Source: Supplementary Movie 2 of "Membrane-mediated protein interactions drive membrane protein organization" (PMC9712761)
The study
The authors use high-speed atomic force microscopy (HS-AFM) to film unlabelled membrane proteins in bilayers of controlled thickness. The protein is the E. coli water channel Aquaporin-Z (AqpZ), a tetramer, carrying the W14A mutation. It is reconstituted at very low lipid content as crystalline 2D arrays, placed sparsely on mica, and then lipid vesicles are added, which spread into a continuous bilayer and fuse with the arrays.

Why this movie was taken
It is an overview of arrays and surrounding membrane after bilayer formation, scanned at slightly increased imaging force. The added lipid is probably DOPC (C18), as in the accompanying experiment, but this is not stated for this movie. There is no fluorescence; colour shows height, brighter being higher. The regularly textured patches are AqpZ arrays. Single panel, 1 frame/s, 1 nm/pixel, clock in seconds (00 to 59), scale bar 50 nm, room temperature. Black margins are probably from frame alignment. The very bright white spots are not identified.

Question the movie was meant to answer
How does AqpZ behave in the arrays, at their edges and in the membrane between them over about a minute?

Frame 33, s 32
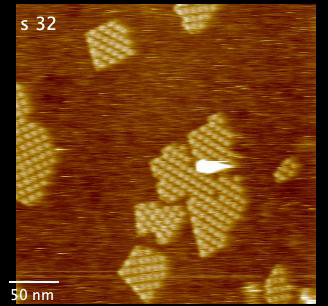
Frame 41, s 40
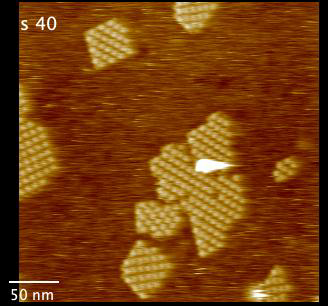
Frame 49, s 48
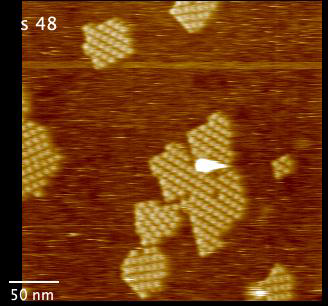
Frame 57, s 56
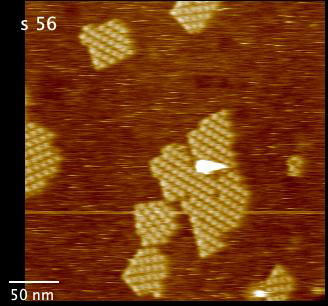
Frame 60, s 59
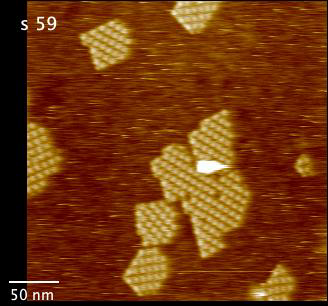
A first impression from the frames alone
A six-tetramer raft slides as a unit, then steps outward while changing shape. Seen: the group shifts about 5 nm toward the central cluster at 45 s and back at 50 s with its pattern largely intact. It then steps outward at 56 and 58 s as its outline changes, ending roughly 20 nm farther out than at 48 s. Large arrays move by about 1 nm or less at these steps. Inference: a small AqpZ assembly can move as a body in the bilayer, or it walks by losing units on one face and gaining on the other. The tip may also push it. Its late loss of shape could be the start of dissolution.

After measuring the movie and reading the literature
Small protein rafts sit still, then jump whole
A raft of six visible water-channel bumps stays put for many seconds, then twice jumps about 5 nm as one intact piece while the larger arrays around it do not move, and later changes shape and travels on; the one fully visible small raft tracked in another movie also jumped, but what holds and releases the rafts is untested.

What is missing comes first. There is no reversed scan, force series or retrace, so the cause of the jumps is untested; the test for exchange was run only in the main movie; and turns in Movies 4 and 7 were judged by eye.

Near the right border of this movie sits an isolated raft of AqpZ showing six bumps. For seconds to tens of seconds it is nearly as still as the crystals around it. Between frames 45 and 46 the whole bump pattern shifts 4.5 nm toward the central cluster, and between 50 and 51 it shifts 5.5 nm outward and up, with correlation about 0.9 each time. Arrays scanned in the same lines do not follow, so drift and misalignment are excluded. The second jump is not a return: the raft lands about 5 nm from its start.

The first reader offered sliding as a body or walking by exchange at the edges. Exchange leaves the remaining molecules on the old lattice, as frames 29 and 44 show, when one bump joins or leaves and the rest stay. The two jumps are off-lattice: a lattice shift gives 0.70 or less. They are rigid slips.

The last four frames differ. The raft ends 20 nm from its place at frame 49, but its area dips from 292 to 213 px and recovers, and rigid and lattice shifts fit almost equally. Exchange, turning and sliding cannot be separated, and dissolution is not shown.

In Movie 4 a raft of about eight bumps moves 10 nm within 2 s with its pattern kept (r 0.97), and within 2-4 s more is broken and gone. In Movie 7 a raft shifts 2.7 nm, but it touches the border, so this is weak. A larger array in Movie 3 made no lasting jump in 169 steps. Two arrays that shrink to small size late in Movies 4 and 7 appear to stay in place and were not tracked. So 2 of 2 small rafts tracked in full view jumped; no rule about size follows.

Single tetramers in C18 diffuse at 0.59 um2/s, so a free raft should not stay in view. Jitter near 0.3 nm suggests anchoring, presumably to mica, with occasional release, thermal or tip-triggered (inference).

The bumps probably mark one of two tetramer orientations, so 'six tetramers' is likely an undercount.

The text, Figs 1 and 2 and the supplement search show only single-molecule exchange and streaks; Figs 3-5 and supplementary images were not opened. The nearest paper, PMC12412613, measures cluster outlines. Intermittent, pinned motion on a support is a familiar kind; this is a new, small-number case.

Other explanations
(1) Walk by losing units on one face and gaining on the other: excluded for 45->46 and 50->51 (r 0.9 off-lattice, at most 0.70 at lattice shifts); not excluded for frames 56-60, nor formally for the 2 s step in Movie 4, where the lattice test is missing. For 56-60: exchange or breakup plus movement 60%, slip or rotation alone 25%, exchange alone 15%. (2) Drift, alignment or scan-line artefact: arrays in the same rows and frames move at most about 1.5 px, so under 3%. (3) Tip pushing as trigger: open, about 45%. For: slightly raised force here, and most steps lie mainly along the fast-scan axis. Against: first step is opposite to the later ones, equally scanned larger arrays do not move, and Movie 4's move is diagonal in a movie not described as raised force. The decisive test (reversed scan, force series) cannot be run. (4) Start of dissolution: not shown here, area falls to 213 px and recovers to 292 px; Movie 4's raft does break up within 2-4 s of its move, one case. (5) Matching alias: the lower array at 40->41 gives (-0.9,-8.0), a lattice vector with poor r; the raft's two steps are not of that kind.

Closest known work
PMC12412613 (opened in passages) is nearest: HS-AFM of FocA and GlpF clusters with the same bilayer-extension method; contour changes about the centre of mass, rearrangement and molecule rotation inside clusters, 'cluster mobility' in that sense, clusters 'overall stable', tip influence 'can never be entirely excluded'. Left as new: an intact shift of a whole lattice patch against fixed neighbours, which I did not find in those passages; its movies were not available to me. PMC9712761 (source, opened): tetramer diffusion and edge exchange only. PMC7368039 and PMC9268156 (abstracts only in search results): diffusing nanotube porins and DNA origami tiles; other objects, same kind of imaging. Pinned, intermittent motion on solid supports is background known to me from memory, not tested here.

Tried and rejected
Centroid alone: bump gain or loss (frames 29, 44) moves it by about 2 nm without raft motion. Rotation search for the two main steps: no gain beyond 4 degrees; for 57 onward apparent rotations of -8 to -24 degrees raise r by at most 0.03 and are not claimed. First registration script failed on a library argument. Autocorrelation of the raft alone is too small to give a lattice. Frames 1-14 not tracked: raft cut by the border. Movie 4 residuals of 1-2 nm at frames 25-35 are unreliable, as the two control arrays disagree there, and were not counted. Movie 4 frame 109 entry is not the raft. Movie 7 entries after 115, raft cut by the border, not counted. A size threshold ('small move, large do not') was in my first draft and is withdrawn: too few objects.

